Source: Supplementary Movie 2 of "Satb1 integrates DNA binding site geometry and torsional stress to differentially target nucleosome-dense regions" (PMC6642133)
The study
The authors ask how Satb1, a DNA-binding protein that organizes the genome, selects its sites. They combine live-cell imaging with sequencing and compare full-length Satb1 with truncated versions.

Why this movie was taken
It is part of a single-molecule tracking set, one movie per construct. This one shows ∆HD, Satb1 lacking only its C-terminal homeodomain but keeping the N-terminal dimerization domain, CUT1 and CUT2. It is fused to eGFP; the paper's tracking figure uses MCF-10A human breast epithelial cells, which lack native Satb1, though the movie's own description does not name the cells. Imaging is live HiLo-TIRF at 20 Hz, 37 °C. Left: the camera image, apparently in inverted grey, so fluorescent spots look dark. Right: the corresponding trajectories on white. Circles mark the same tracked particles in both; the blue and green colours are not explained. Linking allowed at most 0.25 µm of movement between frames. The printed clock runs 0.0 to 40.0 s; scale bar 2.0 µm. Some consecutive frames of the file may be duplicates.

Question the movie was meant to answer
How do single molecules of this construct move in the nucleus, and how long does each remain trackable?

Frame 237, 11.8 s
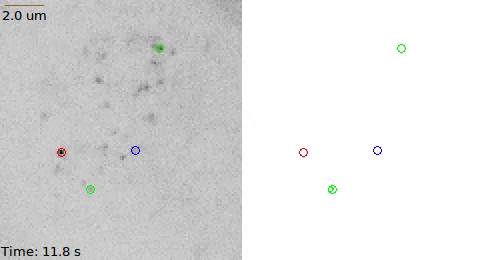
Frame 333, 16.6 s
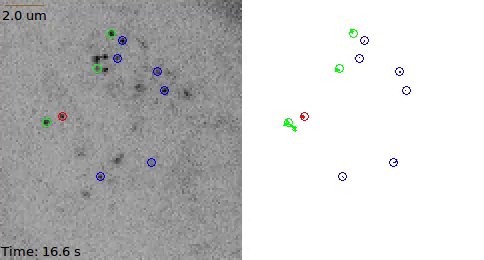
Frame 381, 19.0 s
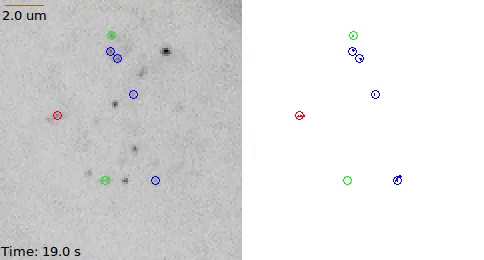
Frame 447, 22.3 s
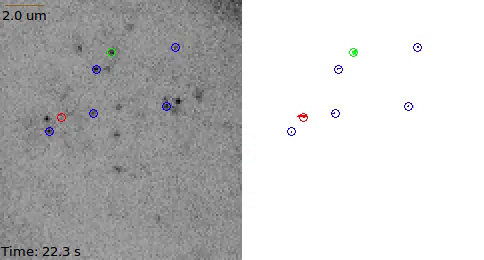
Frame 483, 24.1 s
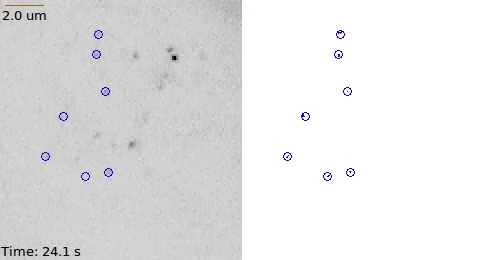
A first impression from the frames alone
All tracks over 4 s lie in one narrow strip at the left edge, and one place there stays occupied for about 12 s. The three longest tracks in the movie (11.8-16.5, 13.8-18.3 and 18.5-23.3 s) all fall in the same left-hand strip, and the last two share one place. Further tracks mark that place at 24.0-24.1, 24.5, 25.1 and 26.2 s. Apart from the merged localization near 19.0 s, every sampled position there agrees to about 0.1 µm over roughly 12 s. A third track, lasting over 2 s, settles within 1 µm of it from 14.8 s. The notes describe these visits one by one but do not point out that the longest ones cluster in space. Peripheral chromatin is generally slow and AT-rich, so this could be a preferred, unusually immobile Satb1 neighbourhood where real occupancy exceeds any single track. Cautions: only three tracks, two of them at one place; the nuclear outline is not visible; the two places share almost the same camera column; and a fixed emitter or better focus at that edge could mimic stability.

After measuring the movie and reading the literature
One long-occupied Satb1 site; no special left edge
One spot in this single nucleus really does hold a nearly still Satb1 signal for about 12 seconds, but 7 of the 10 longest-held spots lie outside the left strip once short breaks in the tracking are joined, so the left edge does not stand out.

What could not be tested comes first: no H2B movie, lamin stain, cell-free field or second ∆HD nucleus is available. Everything below concerns one nucleus.

Satb1 lacking its homeodomain appears as spots that stay put while held and vanish on release, bleaching or loss of focus. The first reader saw the three longest tracks at the left edge and proposed a special immobile neighbourhood.

The long-held place is real. At site A the camera signal is near zero until about 13.7 s, then stays well above background to about 26.3 s. Its fitted position spreads by 0.06-0.07 µm. The two red tracks there are separated by one sampled dark frame at 18.4 s, and the spot is visible without a circle at 23.5-23.6 s. Occupancy therefore exceeds any single printed track. Whether it is one molecule is untested: another spot merges near 19 s and brightness falls near 20 s.

The special left edge is not supported. Joining pieces across gaps of 0.2 s or less raises the tracks over 4 s from 3 to 10, against 3.2 when positions are jittered; 7 of the 10 are outside the left strip. Some joins are uncertain, including the 10.6 s one at the upper right, and joining adds only about one long track each in FL and N-C1. Left tracks average 1.49 s against 1.21 s elsewhere (p 0.11), and 1.14 s without A and B. The top and bottom strips are longer still, at 1.70 and 1.76 s. The largest of the four strips exceeds chance at p 0.048, so a weak general edge effect is not excluded, though duration shows no relation to depth in the tracked area in 3 of 3 movies tested. The left share, 3 of 10 against 14% expected, leans the reader's way without significance (p 0.15). A and B move like other long-track sites.

A camera defect is unlikely: the signals start and stop, and the same column stays dark. Long-held sites occur in FL (10 of 259) and N-C1 (9 of 188) and, at the strict gap, not in N (0 of 36; 1 at 1 s gaps). This fits a need for CUT1, an inference from one cell each.

The source paper shows hotspots with many-second traces (Fig. 1f-i), ∆HD durations beyond 10 s (Fig. 7), and no apparent sub-nuclear preference. Its Methods state no gap closing; another laboratory fills single-frame gaps for blinking. What is left is one ordinary long-held site seen through a broken track.

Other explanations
1. Preferred, unusually immobile left neighbourhood. For: 3 of 10 long sites at the left against 14% expected (p 0.15). Against: without A and B left tracks are no longer than others, top and bottom strips are longer, and mobility is ordinary. About 7%. A weak preference for outer strips in general (max-strip p 0.048, top and bottom) cannot be excluded; hull depth shows none.
2. Fixed emitter or camera-column defect: signal at A and B starts and stops, and same-column positions (y80, y200) stay near 0. Under 2%. Cell-free fields are not available.
3. Better focus at the left: spot width 1.88 px at A, 2.00 at B, 1.92-2.48 elsewhere, so slightly sharper. About 8% as a contributor.
4. Successive molecules at A (exchange or rebinding): the merging spot and brightness drop allow it; the 0.1 s blink and fixed position argue against. Returns within 0.2 µm after 0.5-3 s exceed a 0.8 µm jitter null in 3 of 3 movies tested (12 vs 5.7; 22 vs 3.3; 9 vs 1.5), but blinking does the same. About 30%.
5. Two co-bound molecules, one bleaching near 20 s: step residual 0.67 against 0.72 for a line, on rescaled 8-bit data. About 15%, overlapping rival 4.

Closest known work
PMC6642133 (opened; nearest): long-lasting Satb1 tracks, ∆HD durations beyond 10 s, and scattered hotspots. Left as new: only this individual ∆HD site and its time course, and the note that its track is cut by a blink.
PMC4381973 (passages opened): clustered Sox2 stable binding sites, residence about 7 s; different factor, 3D imaging.
PMC5482060 (passages opened): steroid receptor tracking; fills single-frame gaps attributed to blinking and discusses underestimated residence from bleaching; different factor.
PMC12490858 (search abstract only): SATB1 at BURs, genomic, no tracking in the abstract.

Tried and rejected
Fixed emitter or column defect. Overlay creating the signal. Lower mobility. Left preference by fifths, hull depth, permutation and four-side comparison. Nuclear outline from background projections: curved structures but no clear envelope. General revisit statistic: excess at 0.5-3 s, weak or inconsistent beyond 3 s. My first draft said N had no long site from a check, which had not tested N; a check now does (0 at 0.2 s gaps, 1 at 1 s).

